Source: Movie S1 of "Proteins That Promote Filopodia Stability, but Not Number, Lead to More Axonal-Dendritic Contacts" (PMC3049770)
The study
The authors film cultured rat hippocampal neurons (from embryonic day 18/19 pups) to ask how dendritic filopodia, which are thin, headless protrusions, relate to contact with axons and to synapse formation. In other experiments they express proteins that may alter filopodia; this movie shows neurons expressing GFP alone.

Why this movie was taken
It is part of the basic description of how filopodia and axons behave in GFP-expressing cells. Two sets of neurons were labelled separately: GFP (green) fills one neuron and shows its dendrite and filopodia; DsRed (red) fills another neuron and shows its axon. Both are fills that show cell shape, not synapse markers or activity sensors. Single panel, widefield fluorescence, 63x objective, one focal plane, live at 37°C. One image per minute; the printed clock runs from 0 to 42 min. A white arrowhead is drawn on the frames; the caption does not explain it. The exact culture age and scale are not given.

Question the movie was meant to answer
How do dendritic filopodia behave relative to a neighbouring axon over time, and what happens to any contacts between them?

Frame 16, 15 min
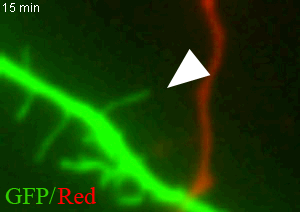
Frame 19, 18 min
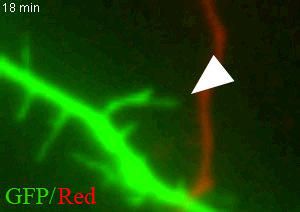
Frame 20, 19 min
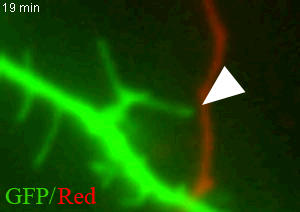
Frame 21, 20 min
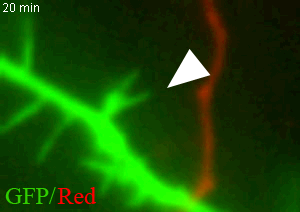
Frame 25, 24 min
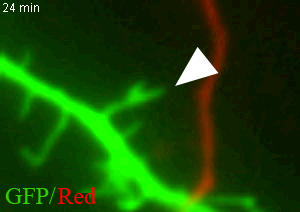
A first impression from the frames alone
Shifting shaft swellings may set the timing of local filopodial bursts. The shaft is thick and ruffled farther from the crossing at 13 min, slim at 14 min, thick just past the arrowhead filopodium's base at 15 min, and thicker nearer the crossing at 16-18 min. Thickening lies at the filopodium's base at 19 and 25 min, just when multiple long processes leave it. Travelling actin-rich swellings occur in cultured hippocampal neurites, so a moving wave could deliver actin and membrane and trigger bursts in passing. The slim shaft at 14 min breaks continuity, and swelling could be the result of retraction instead. Correlation with only two bursts is inference.

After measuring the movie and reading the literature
Dendrite bulge shifts; no clear growth trigger
One bulge appears to slide along a young dendrite for about three minutes, but swellings of the dendrite did not reliably come before bursts of growth by a filopodium: one of its three bursts had no swelling, and one large swelling had no burst.

The first reader proposed that swellings moving along this dendrite time the bursts of its filopodia. Cause and mechanism cannot be tested here: the label is a cell fill, the shaft is saturated and frames are a minute apart. I could test motion, order and recurrence.

Motion is partly there. From 15 to 18 min one bulge shifts from 129 to 177 px along the shaft, about 16-18 px/min at three thresholds, on the edge opposite the marked filopodium. It is the strongest moving track in the film, but shuffled frames give p = 0.053 in its direction and 0.09 for either, and the whole film shows no net motion. The 13 min thickening is on the other edge and is gone at 14 min, so it is not the same bulge. In three other movies the same search found none, although it recovered an injected bulge of similar size.

Timing does not fit a reliable trigger. The filopodium has three bursts, starting at 18, 25 and 37 min. One (37 min, 119 px) leaves a slightly thin base. One (18 min) is already long when the base swells on both sides at 19 min. One (25 min) follows a base swelling that is visible at 24 min. Of three two-sided base swellings, the one at 5-6 min produces no burst. The thickenings at 19 and 25 min are larger on the filopodium's side and do not travel, so much of them is probably its own broad root.

Some measurements favour the reader. The bulge touches the base region at 15 min and filopodial area rises at 16 min, two minutes before the first burst; that area is still within its range at 0-3 min. Filopodium-side base width correlates with filopodial length, about as strongly when length leads by a minute (0.60) as at once (0.56), and somewhat less when it follows (0.45). So they occur together, but order is unresolved. The opposite edge, without the root, shows no relation (0.12). A delayed effect in a single burst cannot be excluded; I give a trigger 8%.

The source paper's Figures 1-5 and S1 do not plot shaft width, and the text does not discuss it. Figure S2, which shows this experiment, was not available. Travelling, neurite-widening actin waves are known in young hippocampal neurites, and moving actin blobs that precede branches are known in fly dendrites. What remains is one possible wave-like swelling in a contact-forming dendrite.

A side note for contact timing: frames 27/28 and 39/40 are the same images under different clock times.

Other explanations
1. Unconnected neighbouring ruffles that look like motion: 0.35. For: p 0.05-0.09, whole-movie lag 0, one event, no recurrence in 3 movies. Against: steady displacement on one edge at three thresholds.
2. Actin wave (an identity for the moving swelling): 0.3. For: speed and widening. Against: no actin label, short path, one edge only, no repeat; soma position unknown.
3. Out-of-focus process over the shaft: 0.15. For: blurred glow near the bulge at 16-18 min, one plane. Against: sharp edge in places.
4. Saturation or display broadening: <0.05. Against: upstream shaft is not wider overall at 15-18 min. Integrated light rises locally by only 8-13%, about 1-2 SD, so it does not prove added volume.
5. Retraction leaves the base thick: 0.2, only for 20-21 and 28-29 min, when the filopodium shortens.
6. First reader's idea, passing swelling triggers bursts: 0.08. For: points (a) and (b). Against: 5, 19 and 37 min.

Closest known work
PMC6168249 (opened), nearest: fly dendrites; F-actin blobs move both ways at 1.4 um/min and 83% of 53 new branches had a blob there beforehand. Same: moving patch and the trigger idea. Differs: actin label, in vivo, new branches; here an unlabelled swelling passes an existing filopodium without clear stalling.
PMC4805541 (opened): DIV1 rat hippocampal neurites; actin waves at 2-3 um/min, widening the shaft, nearly always outward. Differs: immature neurites and no local bursts of dendritic filopodia in the passages read.
PMC5741660 (opened): actin waves at 2.2 um/min with filopodia and lamellipodia on one or both sides. Differs: DIV1-2, effects at growth cones.
PMC9998662 (opened): EVL, MIM and Arp2/3 shape dendritic filopodia and lamellipodia-like flares. Differs: no travelling swelling in the passages read.
PMC5372798: search result only.
LEFT AS NEW: at most, one wave-like swelling in a contact-forming cultured dendrite.

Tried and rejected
Tests needed and their state:
- Motion beyond chance: run; borderline (p 0.053/0.09).
- Recurrence in other movies with positive control: run; 0 of 3, control found.
- Burst order: run with fixed thresholds; mixed, unresolved at 1 min for the 25 min burst.
- Actin or membrane content, perturbation, faster imaging: cannot be run on this GFP fill; mechanism untested.
Rejected:
- One wave from 13 to 18 min: opposite edges, gap at 14 min.
- Repeated waves: lag 0 overall.
- Halo as volume measure: dominated by filopodia (SD 15-39 grey levels at the bulge positions).
- Drift.
- S6 first kymograph: focus spell and misplaced trace; repeated on frames 18-43 only, away from the label.
- A first track script failed on syntax.
- The claim that base width only follows bursts: withdrawn, since lead and lag are nearly symmetric.

